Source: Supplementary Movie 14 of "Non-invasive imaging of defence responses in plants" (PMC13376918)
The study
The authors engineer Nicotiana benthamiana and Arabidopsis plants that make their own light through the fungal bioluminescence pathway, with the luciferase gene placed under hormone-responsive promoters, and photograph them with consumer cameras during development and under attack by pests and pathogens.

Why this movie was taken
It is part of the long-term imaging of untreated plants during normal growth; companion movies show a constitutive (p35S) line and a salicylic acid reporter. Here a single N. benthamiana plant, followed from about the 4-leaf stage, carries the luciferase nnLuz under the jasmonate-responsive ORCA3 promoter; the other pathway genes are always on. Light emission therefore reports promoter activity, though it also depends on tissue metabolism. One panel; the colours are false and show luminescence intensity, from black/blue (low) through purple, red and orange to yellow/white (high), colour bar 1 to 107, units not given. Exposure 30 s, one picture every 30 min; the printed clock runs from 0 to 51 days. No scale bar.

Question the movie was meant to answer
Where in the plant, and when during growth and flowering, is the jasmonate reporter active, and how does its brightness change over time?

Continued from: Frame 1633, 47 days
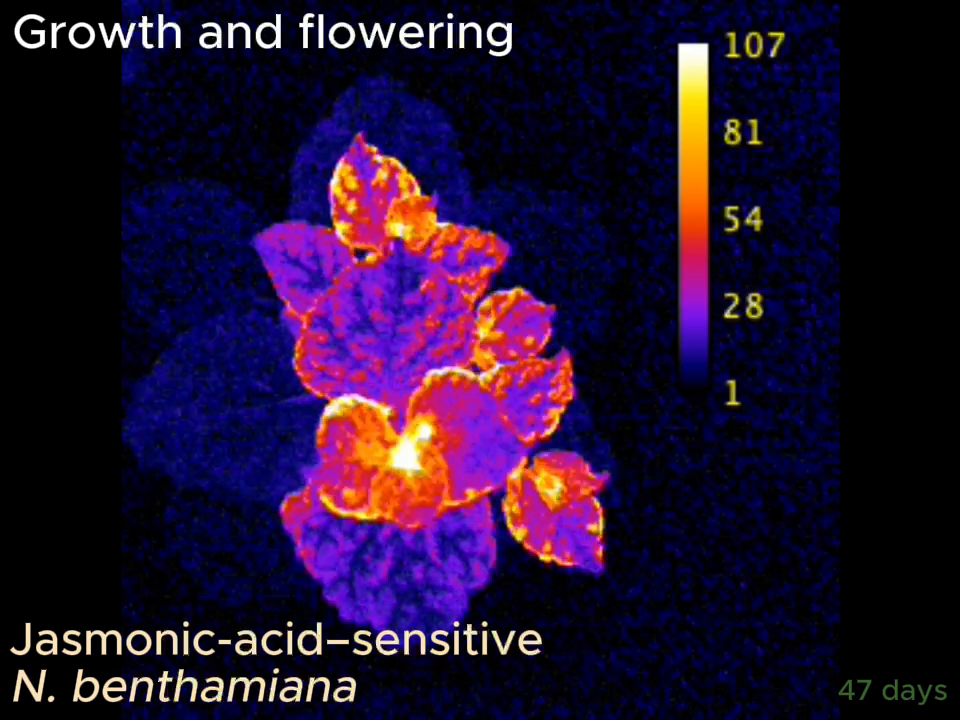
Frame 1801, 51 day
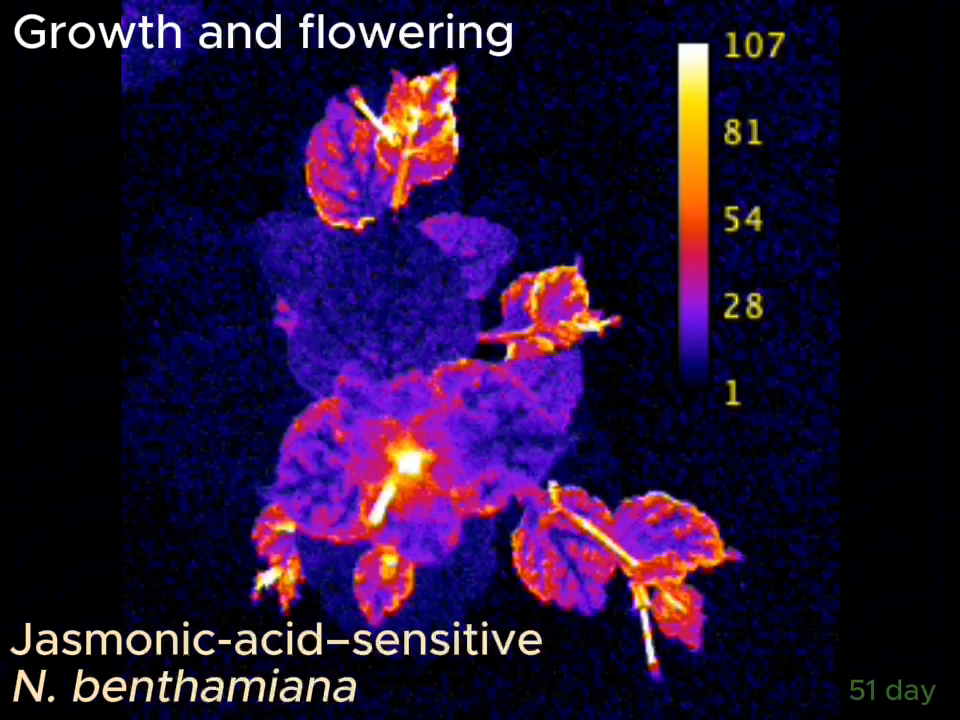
The plant is now flowering, and its flowers emit at the top of the scale. Slender, straight rods without blades extend from the main apex and several side shoots. Most emerge within about the last day, some with dimmer free ends, matching the long corolla tubes of *N. benthamiana*; no open corolla is resolved yet. The day 47 lobe beside the apex was probably an early flower: it lengthened into a rod by day 49, then tilted, shortened and disappeared within about half a day. That is quick enough to suggest bending out of view, covering or shedding rather than gradual ageing.

The tubes are saturated while the free tips reach only about 40% of the scale. Flowers of the companion constitutive plant show the reverse, with a saturated tip on a dimmer tube. Bright flowers are therefore not special to this reporter, but the position of the light within them probably is. In other work, jasmonate perception supports male fertility in tobacco (PMC3991746), and jasmonates are linked to flower opening and, in oilseed rape, to nectar secretion (PMC2824824), so ORCA3 activity low in the flower is plausible.

Side shoots lengthen and their axes light up, while more emerge beneath the main blades. Leaves keep their daily pulse, in step with the constitutive plant, but the larger blades sink after day 50. Output thus ends concentrated in reproductive and young tissues.

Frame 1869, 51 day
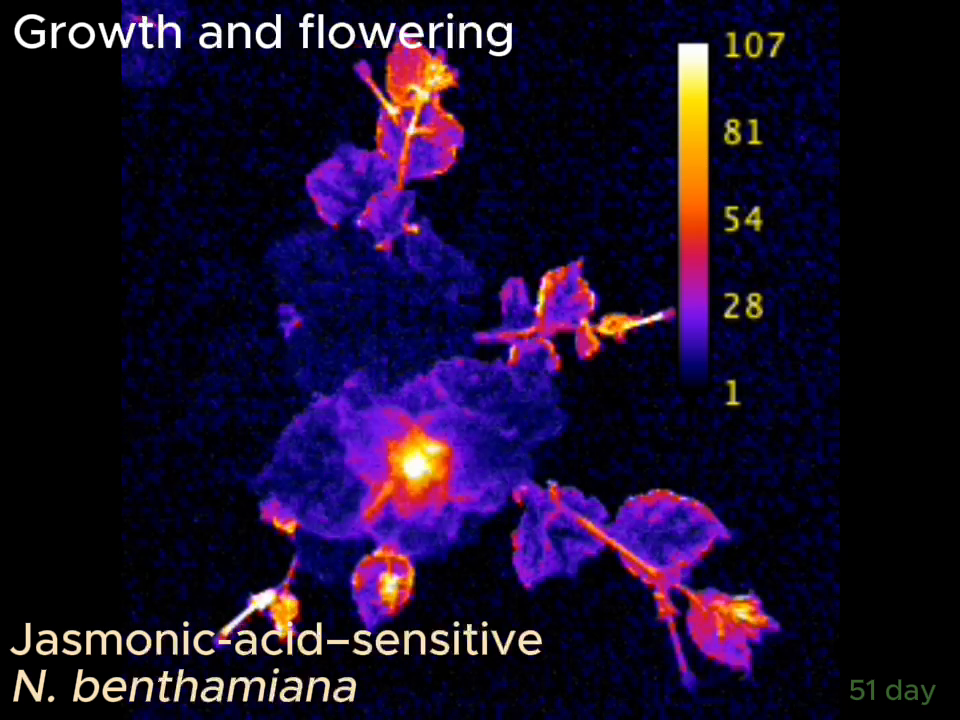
Flowers are opening. On the upper side shoot and on the lower one, the dim end of the tube flares into a lobed corolla, and the upper flower partly closes again before the interval ends. Rods that started near the top of the scale dim while still attached: the lower side-shoot flower first, before it opens, then the upper one and the one on the main apex. Rods on two other side shoots lengthen and stay bright and closed. Dimming thus tracks the age of each flower. Flowers of the companion constitutive plant also open, partly close and later fade from the top of the scale in place, so falling luciferin supply or ageing is enough to explain it. Timed jasmonate signalling may still contribute, especially in the tube, where this reporter is strongest.

The clock stays at day 51, but daily brightness peaks continue at their usual spacing, so about two days pass here. Each peak in the leaves is followed by a deeper trough. The main apex stays saturated and young side-shoot tips remain bright.

Near the end, several blades narrow and their outlines contract together, with dimming. The constitutive plant's leaves contract at about the same time, which points to a shared cause, probably water shortage. Emission does not rise with it, perhaps because metabolism limits it. Output remains concentrated in growing tips and young flowers.

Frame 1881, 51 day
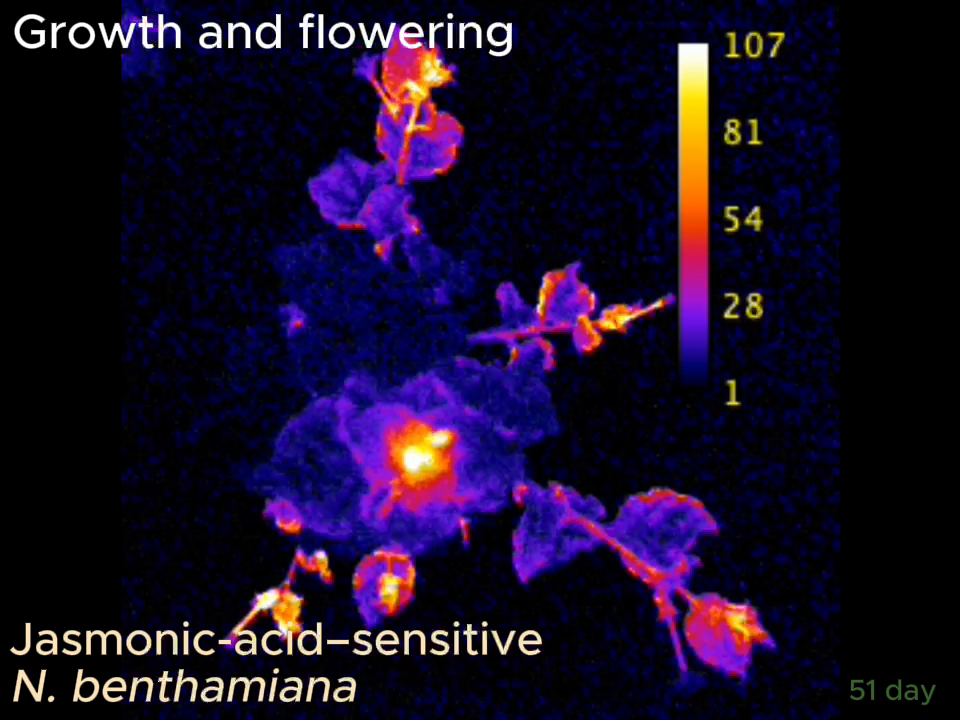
Two flowers that had stayed bright begin to dim, so a bright phase looks like a stage that individual flowers pass through at different times. The low side-shoot flower loses light first along its free tube, while its base stays bright; the flower on the neighbouring side shoot only slips slightly below the top of the scale. The older flower on the upper shoot, already dim, spreads its corolla again, about one daily cycle after its first opening. Flowers thus open, partly close and reopen while they fade. In the companion constitutive plant a flower fades in place over the same hours, so the dimming cannot be credited to jasmonate alone.

Blades stay contracted, and several curl further at their margins, uncovering a small bright shoot and a stub beneath the main rosette. These were probably hidden rather than newly grown. The constitutive plant wilts in parallel and loses a similar fraction of its light, so water loss with limited luciferin or energy supply is the likely cause. The drought stress, if that is what it is, still brings no jasmonate-like surge. The interval probably spans only a few hours, because the daily rhythm advances by about a third of a cycle.

The apex remains saturated, and a second bright lobe separates beside its core, probably a bud or young flower. Reporter output thus persists where new organs form.

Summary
The plant makes its own light: its cells turn caffeic acid into a luciferin, which nnLuz oxidises. Only nnLuz depends on ORCA3, so emission combines promoter activity with luciferin and oxygen supply. In single frames the young plant is undetectable at day 0; a focus, probably the shoot apex, recurs from about day 1 in daily averages, and is distinct from about day 9. By day 21 it is mid-scale and producing leaves that dim as they expand; it jumps toward the top during day 22 and saturates by about day 24. From about day 33 blades brighten and dim in a daily rhythm shared with the constitutive plant, and leaf movements accompany it. A larger, plant-specific rise rides on that rhythm on days 40 to 42. Side shoots with bright young tips grow out between days 44 and 47. By day 51 tubular flowers shine near the top of the scale; at least two open, and several dim while attached. Blades finally contract and curl, probably from wilting, as in the constitutive plant, without a surge. Throughout, output is highest where new organs form and lowest in the oldest leaves.

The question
The movie answers partly. For where and when the reporter emits, it is fairly clear: undetectable at day 0, apex-centred at day 21, apex plus young blades at day 39, side-shoot tips and young leaves at day 47, and apex, side-shoot tips and flowers at the end. Brightness rises over weeks, with daily pulses and late dimming in flowers. Whether this maps jasmonate signalling is only partly answered. The constitutive plant shows the same preference for young over old leaves, the same daily rhythm, and bright flowers that later fade, so these need no jasmonate. What differs here is the pattern within organs: dark veins, bright margins and patchy lamina, and tubes brighter than tips in flowers. One plant per line is too few to be sure. The brightest tissue may be clipped. The clock stalls at day 51, but the continuing daily rhythm puts about three more days after it.

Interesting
1. Leaves pulse about once per day of the printed clock, at the same times as the constitutive plant and, later, the salicylic acid reporter plant. Rhythmic metabolism, environment or leaf posture can explain this; a jasmonate pulse cannot explain it alone. I am confident of the shared timing, not its cause. The higher troughs on days 40 to 42 are not shared and are the better candidate for promoter activity. Test: image ORCA3 and p35S plants under constant conditions with leaves held flat, measuring JA-Ile and caffeic acid through a cycle.

2. Flowers dim while still attached, at different times, and at least one opens, partly closes and reopens as it fades. Constitutive flowers also fade, so luciferin loss or ageing may be enough. The tube-bright, tip-dim pattern is the opposite of the constitutive flower and may mark jasmonate-responsive tissue. I am confident of the opening and dimming, less of the cause. Test: pair white-light images with nnLuz transcripts from tube and limb at staged ages, luciferin feeding and *coi1*-silenced plants.

3. Young blades are brighter at margins and between veins, with midribs well below the lamina, whereas constitutive blades are more even and their midribs outshine the lamina. This suggests ORCA3 activity in mesophyll rather than uneven luciferin. Bright petioles, by contrast, appear in both lines and may reflect thickness or supply. Curled edges could exaggerate the margins. I am fairly sure of the contrast between lines. Test: image ORCA3-driven fluorescent protein in sections and compare flattened leaves of both lines.

